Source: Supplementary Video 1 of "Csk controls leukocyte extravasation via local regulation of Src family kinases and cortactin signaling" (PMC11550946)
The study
The authors delete the kinase Csk, a negative regulator of Src family kinases, in the endothelial cells of mice and test whether this affects vascular permeability and the interaction of leukocytes with the vessel wall.

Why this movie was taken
It illustrates the control genotype, Csk lox/lox (floxed Csk, control for the endothelial knock-out), injected i.p. with tamoxifen daily for 5 days. The cremaster muscle of the anaesthetised mouse was inflamed by intrascrotal IL-1β (50 ng) and prepared for intravital microscopy 4 h later. One greyscale panel, with no fluorescent marker mentioned, shows muscle tissue with a postcapillary venule (venules of 20 to 30 µm diameter were analysed); nothing is labelled in the frames. Upright microscope, 40x objective, recorded at 10 frames/s; no clock is printed. The file has 599 frames; the real time covered is not stated. Scale bar 25 µm.

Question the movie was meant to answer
How do leukocytes behave inside and around an inflamed venule in a control animal?

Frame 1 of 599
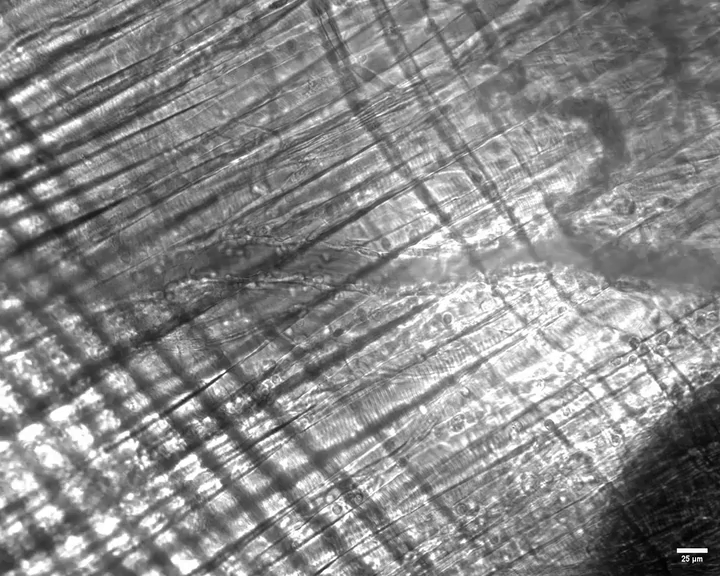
The cremaster is a thin sheet of skeletal muscle, and here its striated fibres cross in layers around a postcapillary venule, the vessel segment where leukocytes normally leave the blood. The venule crosses the tissue, its lumen darkened by haemoglobin in streaming red cells, and a tortuous side vessel appears to join it. From other work, IL-1β makes venular endothelium display P- and E-selectin, ICAM-1 and VCAM-1. Selectins let leukocytes roll; chemokines then activate their integrins, so they arrest, crawl and squeeze between endothelial cells, whose VE-cadherin junctions must loosen. Src kinases phosphorylate this junctional machinery and Csk restrains them. In this floxed control, endothelial Csk should be intact, so the movie sets the baseline for recruitment and extravasation.

Four hours after IL-1β, the tissue already looks inflamed: small round cells line the venule's wall, most clearly along the stretch away from the junction, and others of leukocyte size lie among the muscle fibres well outside it. Those outside are probably neutrophils that emigrated earlier, though without a marker resident cells cannot be excluded. One still frame cannot separate rolling from firmly attached cells, or cells just inside the endothelium from cells just outside; their movement over the next frames should.

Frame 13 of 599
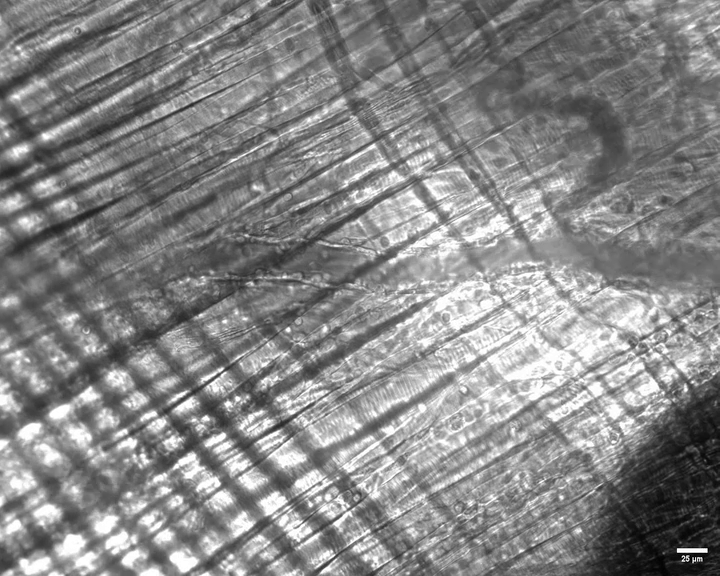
Leukocytes are rolling in the venule from the outset. Near the side-vessel junction, small round bodies move along the lumen in one direction, toward and past the junction, at roughly 18 µm/s if the frames follow one another at the recording rate. Free-flowing blood cells would cross this view far faster, so these cells are being braked, most likely by selectin bonds. Their common direction also shows that blood runs from the far stretch of the venule toward the junction.

Other leukocytes are already held: the beads on the lower wall and a bright cell against the upper wall do not move over this second or so, as integrin-held or subendothelial cells would not. Extravascular cells, including a cluster among the fibres well below the venule, keep their places, which is expected because neutrophils in tissue crawl only micrometres per minute. Focus shifts slightly, so I read no detachment or emigration from cells that merely sharpen or fade.

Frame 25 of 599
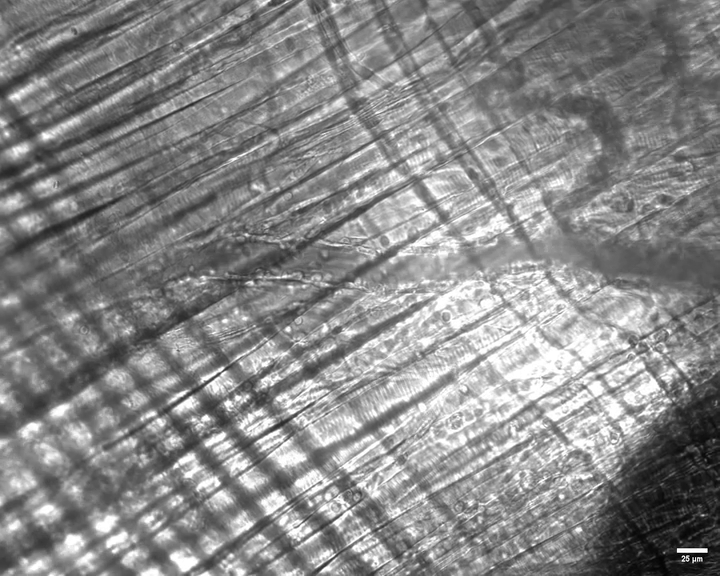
One wall-held leukocyte lets go and starts to roll. The bright cell that sat against the upper wall of the venule stays for the first part of this interval, then slides about 10 µm along the wall toward the side-vessel junction. Its bonds with the endothelium had therefore been reversible. Two or more other round bodies roll the same way, one of them near the junction at about 25 µm/s if the frames follow at the recording rate. The venule thus holds arrested and rolling cells side by side.

The side vessel probably joins the venule, since its lower limb can be followed down to the venule wall. Its mottled, changing column suggests perfusion, though its flow direction cannot yet be read. The bead-like lower row, a round cell just outside the upper wall and the cluster far below the vessel stay in place. I see no cell crossing the wall, which usually takes minutes, so this says little about how permissive the control endothelium is.

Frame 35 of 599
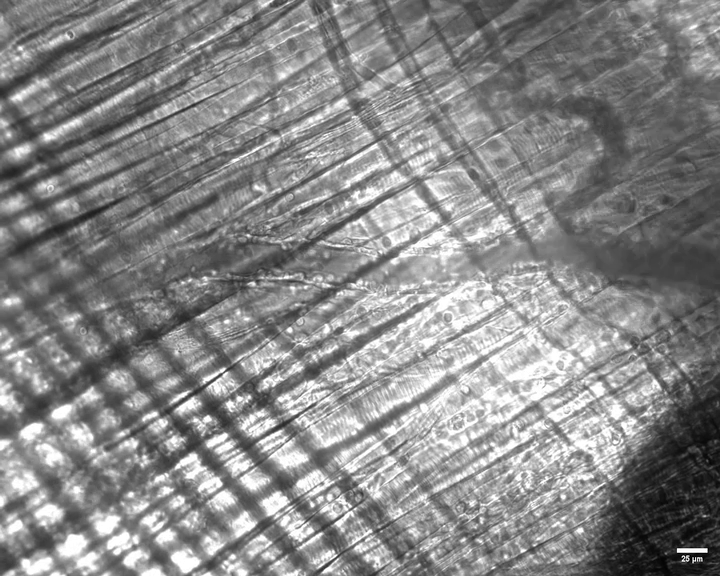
The leukocyte that left the upper wall keeps rolling toward the junction, covering about 15 µm in about a second if the frames follow at the recording rate. Others roll in from the far end of the venule at roughly 10 to 20 µm/s. Selectin bonds forming in front of a cell and breaking behind it would give this slow, continuous movement under flow.

A second population is stationary. Round cells stand out like beads on both walls of the far stretch, most clearly the lower one, and do not move while the rollers go past. They could be integrin-held on the endothelium or lying just beneath it among pericytes and basement membrane. They sharpen together with the wall lines, so they were most likely already there.

The lumen behind the rolling cells stays smooth, which fits red cells moving too fast to be resolved. The extravascular cells, including the large pale one below the venule and the distant cluster, keep their places.

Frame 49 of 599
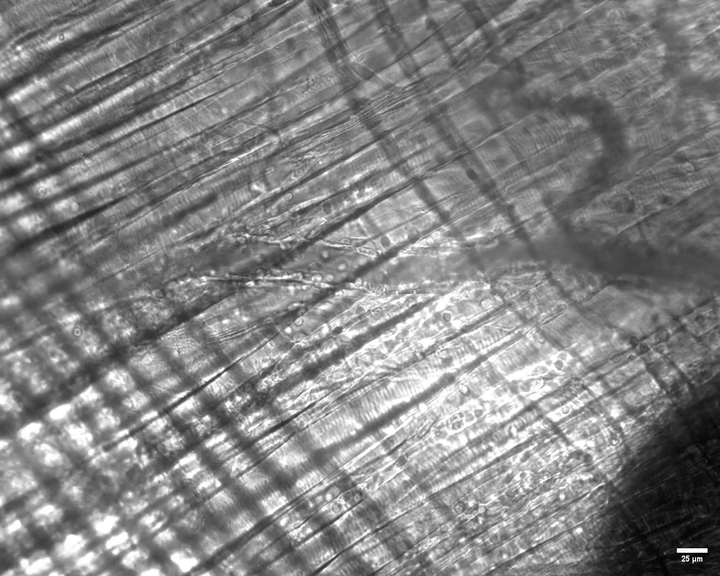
Rolling continues, and another leukocyte lets go of the upper wall. A cell that had been stationary there since the start moves off toward the junction, covering about 10 µm by the end of the interval. The cell released earlier has by now rolled a further 25 µm, at about 18 µm/s if the frames follow at the recording rate. More rollers enter from the far end.

Several round cells now lie between the two wall lines, over what had looked like smooth lumen. Some are these rollers; others do not move and are probably held on the near or far face of the venule, seen face-on. Leukocytes therefore interact with more of the vessel's circumference than the two edge rows suggested.

The bead-like lower row and the extravascular cluster keep their places. The side vessel's column stays dark and mottled, consistent with continued perfusion.

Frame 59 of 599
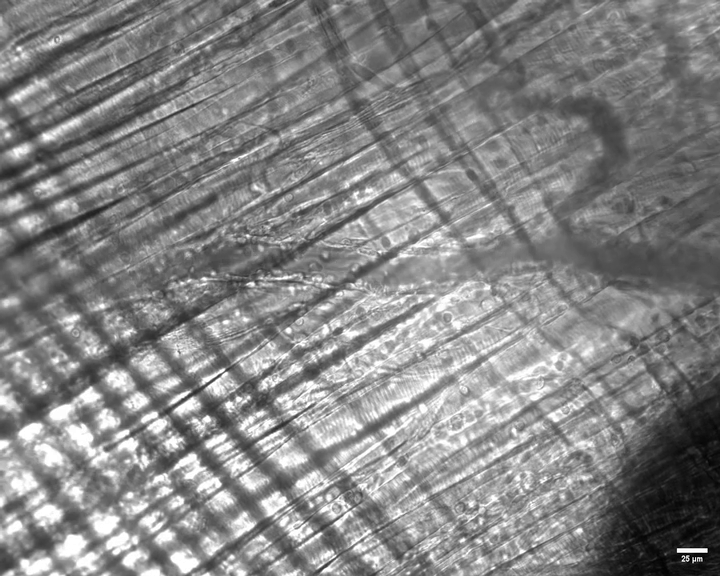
Leukocytes roll past a fixed population of adherent ones. At least five round bodies shift toward the side-vessel junction in about a second, if the frames follow at the recording rate, at roughly 10 to 20 µm/s. One that recently left the upper wall covers about 15 µm, more than its own diameter. In resting cremaster venues of non-diabetic mice, rolling near 50 µm/s has been measured (PMC7700516), so these cells are moving slowly. Cytokine-induced selectins with partly activated β2 integrins could brake them, since integrins are known to slow rolling (PMC8417109), but the movie does not show which bonds act.

The round cells that bead both walls away from the junction stay where they were, as do some of those between the wall lines, which fits firm adhesion or a subendothelial position. The distant extravascular cluster and the single round cell below the far stretch also hold their places. The brightening of the muscle there reflects light or focus, not contraction or oedema.

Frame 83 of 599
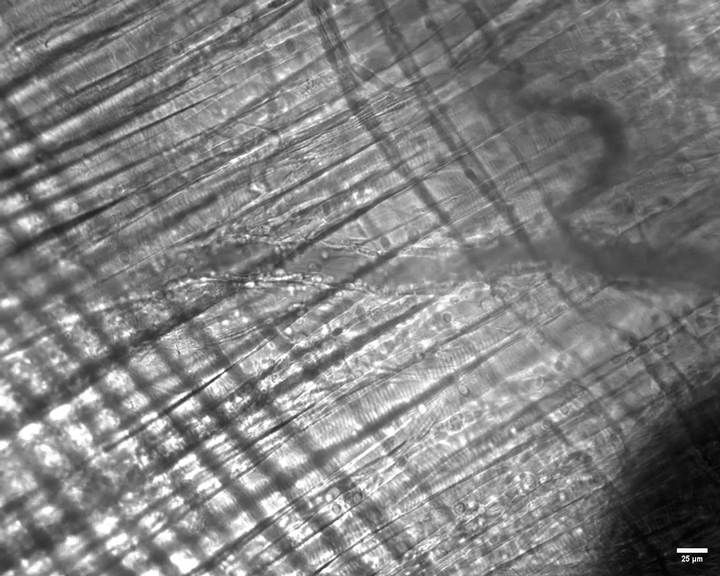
Rolling leukocytes slow down by different amounts as they pass along the venule. About ten moving bodies can be followed over 2.4 s if the frames follow at the recording rate, all toward the junction. Some keep to about 20 µm/s, while others near the upper wall and in the mid-lumen drop to 3 to 6 µm/s. Such spread within one vessel is what different numbers of selectin and integrin bonds per cell would produce. The bead-like row on the lower wall stays fixed while the rollers pass, which separates it clearly from slow rolling.

Two isolated round cells over the muscle, one far above the venule and one below its far end, drift the same way by some 5 to 8 µm, against the direction of venular flow, while the fibres beneath stay put. Tissue leukocytes crawl micrometres per minute, so these are probably loose cells carried passively, perhaps in fluid over the muscle. The distant cluster stays fixed, consistent with cells held within the tissue.

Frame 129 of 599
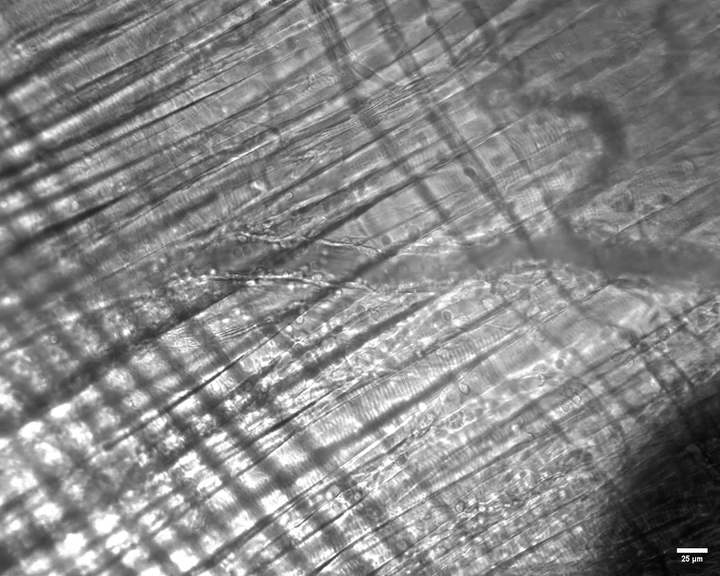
The venule carries a steady stream of rolling leukocytes from the far end toward the junction. Over 4.6 s, if the frames follow at the recording rate, more than ten can be followed. Most travel at roughly 10 to 25 µm/s, but a few creep at about 5 µm/s, one of them near the upper wall. Several decelerate as they reach the crowded part of the far stretch. Stronger local adhesion could cause this, as could collision with cells already held there.

The beads on the lower wall remain fixed throughout and are therefore arrested or subendothelial. I see no cell crossing the wall.

Single round cells below the venule and the distant cluster hold their places. The isolated cell below the far end drifts on by about another 10 µm, in keeping with passive transport. The side vessel keeps its calibre and dark column, giving no sign of constriction or emptying.

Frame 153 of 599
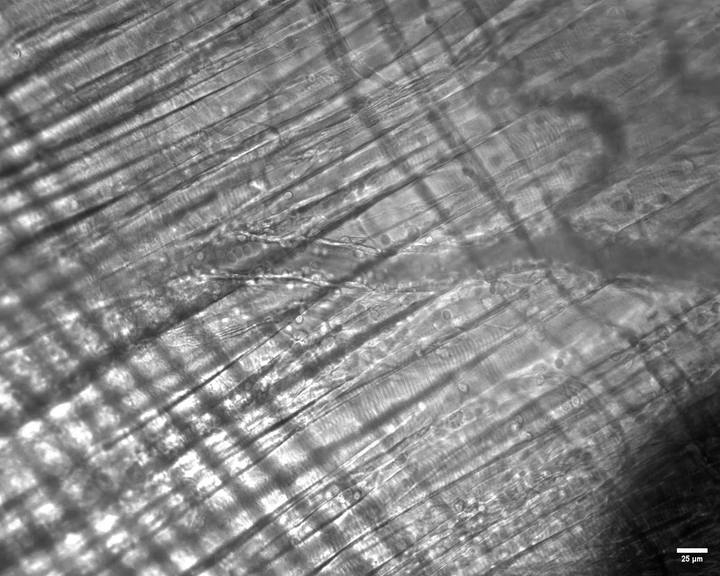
Leukocytes roll along several lanes of the venule at once. One in the lower lumen covers almost 40 µm in 2.4 s, about 16 µm/s if the frames follow at the recording rate, and another follows the upper wall at about 14 µm/s. Others near the far end slow to a few µm/s.

Between the wall lines of the far stretch, a small group of dark-rimmed round cells stands out and does not move while rollers pass beside it. These are probably leukocytes firmly held on the near or far face of the venule. The focus is changing, so their sharper outlines do not prove that they have just arrested.

The beads on the lower wall persist, as do the extravascular cells just below the venule and the distant cluster, with no visible crossing of the endothelium. The isolated cell below the far end fades from view, so its passive drift can no longer be followed. The side vessel keeps its calibre and dark column.

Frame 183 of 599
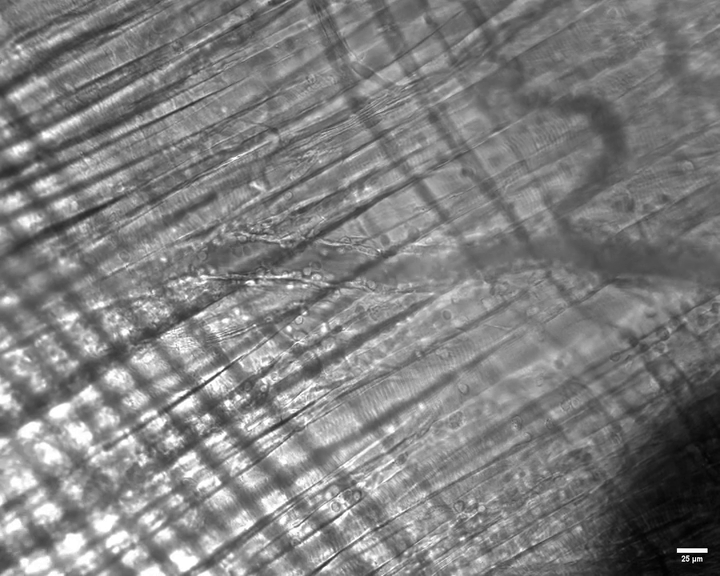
Rolling and firm adhesion go on together. Over 3 s, if the frames follow at the recording rate, one leukocyte rolls about 35 µm along the upper wall at 15 µm/s. Others move at up to about 25 µm/s near the middle of the vessel, and one near the far end slows below 10 µm/s. All go toward the junction. The group between the wall lines and the row on the lower wall stay fixed beside them, so they are held cells rather than slow rollers. No cell crosses the endothelium that I can see.

Among the muscle fibres well below that stretch, a compact group of round cells now shows as separate rings where only one or two were distinct before. Cells crawling at micrometres per minute could not have gathered so quickly, so they were probably already there. If they are leukocytes, the emigrated population is larger than I could see earlier, although resident cells remain possible. The other distant cluster stays in place.

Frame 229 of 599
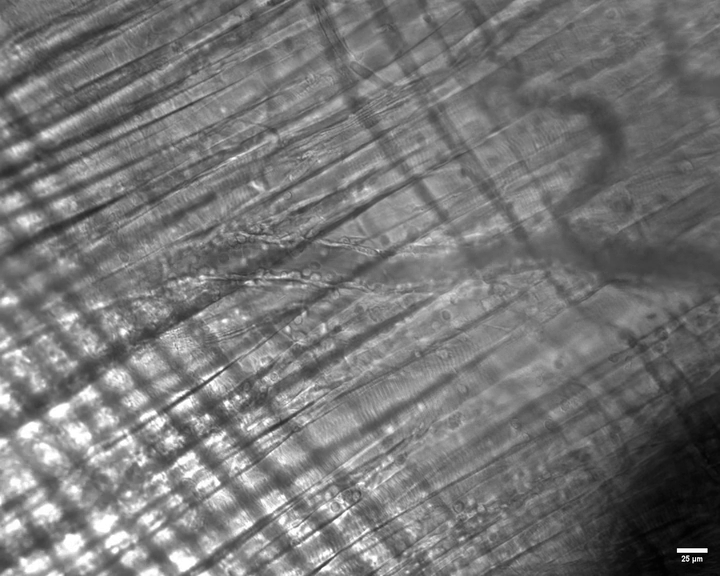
A leukocyte rolling along the upper wall of the far stretch is slowing sharply. Over its first 12 µm or so it moves at about 15 µm/s, if the frames follow at the recording rate, and by the end it has fallen to less than half that. A bright, compact cell, it stays close to the endothelium throughout. Chemokine-triggered integrin activation would produce such braking, though nothing here reports integrins. Other rollers pass at 10 to 25 µm/s in the same direction, so blood flow has not slowed.

The bead-like row on the lower wall and the group between the wall lines stay fixed over these 4.6 s, although the group becomes less distinct as focus shifts. The single round cells near the venule and the distant cluster also hold, as expected for tissue leukocytes over seconds. The side vessel keeps its calibre and dark column, so nothing suggests that vessel tone has changed.

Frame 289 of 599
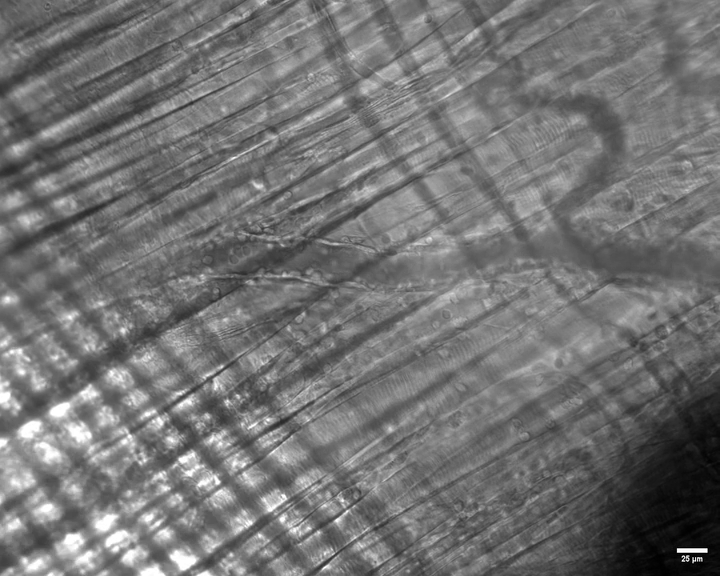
The leukocyte that was braking on the upper wall now arrests. It creeps about 4 µm in the first two seconds, if the frames follow at the recording rate, and then stays almost still for the rest of the interval. This is the step from rolling to firm adhesion, which other work ascribes to β2 integrins reaching full affinity (PMC8417109). Flow continues around it: another cell travels about 55 µm through the mid-lumen at roughly 30 µm/s, and several more roll past at 10 to 20 µm/s. The older rows on both walls stay fixed, and I see no crossing.

In the angle between side vessel and venule, a rounded, dark-centred cell and a smaller one farther out hold position, so neither has just emigrated. They could be extravasated leukocytes or resident perivascular cells such as macrophages or mast cells.

The side vessel's column stays dark, with mottling that varies while its calibre holds, which suggests continued perfusion. Its flow direction is still unreadable.

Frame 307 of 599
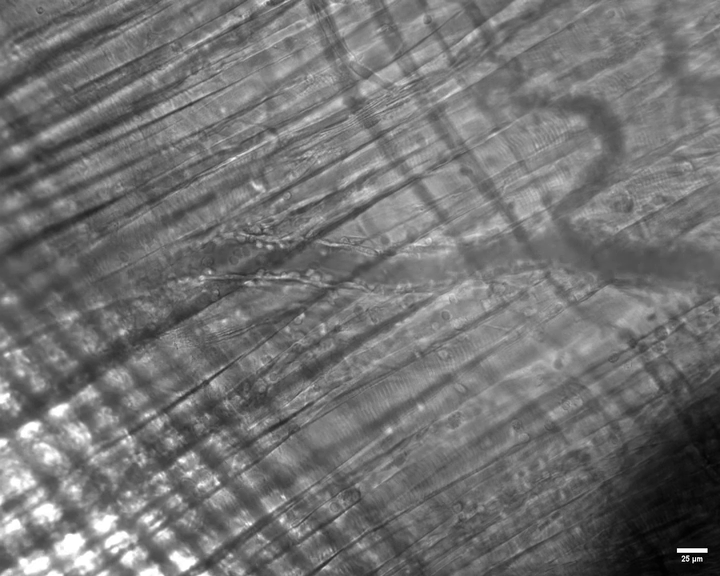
The newly arrested leukocyte holds its place on the upper wall for the whole of this interval, just under two seconds if the frames follow at the recording rate. Its adhesion therefore outlasts a brief pause. Rollers still pass it and move on toward the junction: one crosses the middle of the far stretch at about 15 µm/s, another goes on nearer the junction at about 12 µm/s. The venule thus sorts cells into passing and held ones under the same flow.

Round bodies still bead both walls, and some on the lower wall stand out again, so their earlier softening was focus rather than lost adhesion. I see no crossing.

Outside the vessel, the dark-centred cell in the angle with the side vessel, the single round cells just below the venule and the distant cluster all hold position. The muscle dims at the far end without its fibres shortening, so I infer no contraction.

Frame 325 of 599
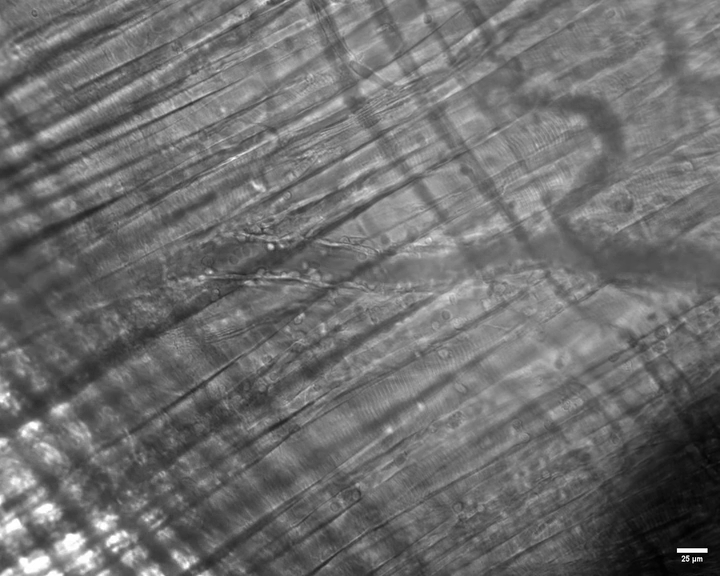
A second leukocyte rolls up to the one arrested on the upper wall and slows beside it. It comes in at about 20 µm/s, if the frames follow at the recording rate, and drops to about 5 µm/s. The brighter, crisper body at that site by the end is the two cells lying together. Collision with the held cell could brake it, and so could a patch of more adhesive endothelium.

Other leukocytes roll on through the lower lumen at about 10 to 15 µm/s, all toward the junction. The beaded rows on both walls and the rimmed cells between the wall lines stay in nearly the same places, which fits firm adhesion on the near or far face or at the edges. No cell crosses the wall.

The compact group among the fibres below keeps its ring-like outlines in place, as expected for tissue cells over so short a time. The muscle beside it dims without its fibres shortening, and the side vessel keeps its calibre.

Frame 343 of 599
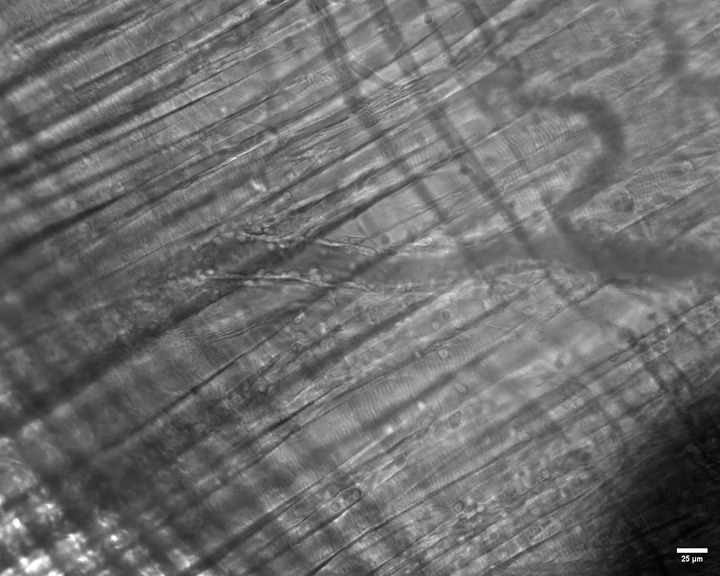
The leukocyte that had slowed beside the arrested cell speeds up again and rolls on. It leaves at about 17 µm/s, if the frames follow at the recording rate, and passes under a dark fibre; a round cell then emerges farther along the same wall and continues toward the junction, very probably the same one. The arrested cell stays behind. Slowing at the endothelium therefore need not lead to arrest.

A second roller in the lower lumen moves in a similarly uneven way, creeping near 10 µm/s, darting about 20 µm in half a second, then settling to about 17 µm/s. Bonds that fail and re-form would give this stop-and-go movement; a passing collision with adherent cells could add to it.

Both beaded rows persist, and I see none of their cells crossing the wall. The extravascular cells keep their places. The muscle at the far end dims further without its fibres shortening, so nothing suggests contraction.

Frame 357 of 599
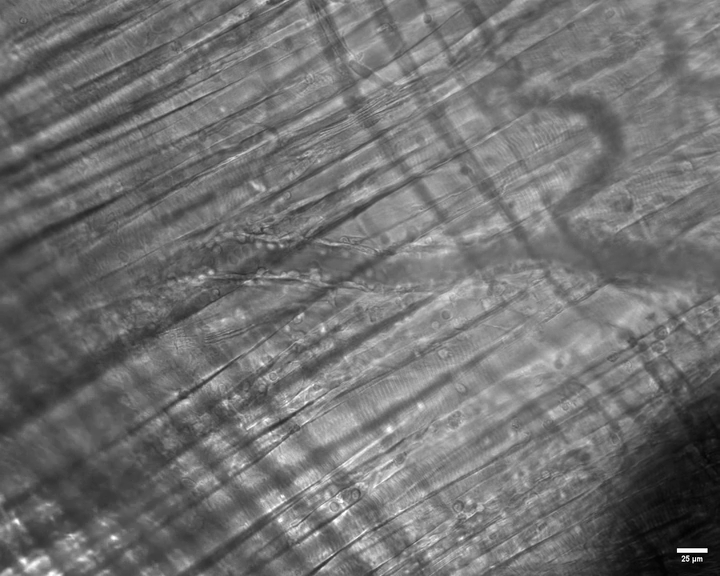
Several leukocytes roll toward the junction while the adherent ones stay put. Over 1.4 s, if the frames follow at the recording rate, one crosses the middle of the far stretch at about 17 µm/s, and another in the lower lumen continues at about 11 µm/s. The cell on the upper wall accelerates to more than 30 µm/s as it moves away, as a cell losing its bonds would. The arrested leukocyte on that wall remains in place, as do both beaded rows and the rimmed cells between the wall lines. I see no crossing.

The muscle below that stretch brightens again, reversing the recent dimming, while its fibres and the small bodies along them keep their positions. A contraction would have shortened or displaced them, so changing light or focus is the better explanation. Round cells among these fibres become clearer in place, which is no evidence of fresh emigration. The distant cluster stays put, and the side vessel keeps its calibre.

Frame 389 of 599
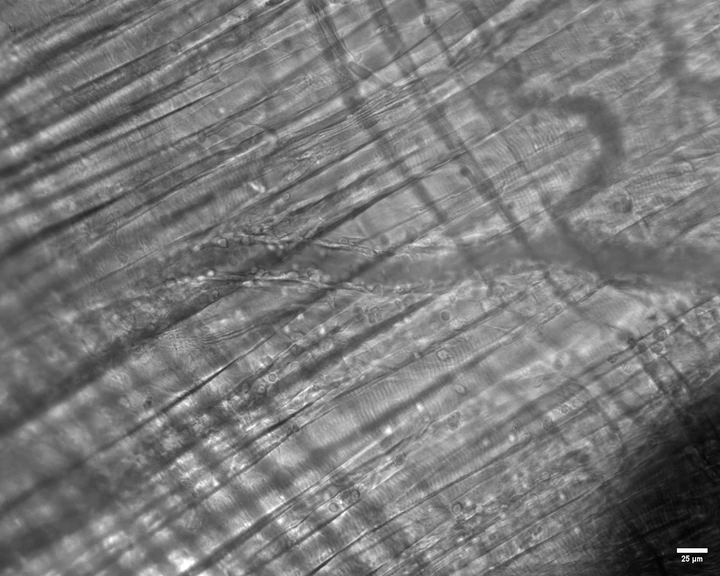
Leukocytes keep rolling through the venule; one covers about 55 µm of the lower lumen in 2.9 s, near 20 µm/s if the frames follow at the recording rate. Others along the upper wall slow to 3 to 6 µm/s. The leukocyte that arrested on that wall is still there, and the beaded rows persist beside the rollers, so these are held cells. I see no crossing.

A small dark body below the far stretch of the venule travels steadily by roughly 25 to 30 µm, probably carried passively. At about 9 µm/s it moves tens of times faster than a leukocyte crawls through tissue, and it goes opposite to the venule's flow. It leaves the edge of a muscle fibre and cuts across the fibre direction, whereas cremaster capillaries mostly run along the fibres, so transport in a capillary is less likely than drift in fluid over the muscle. Its identity is unknown. The ring-like cells among the fibres and the distant cluster hold their places.

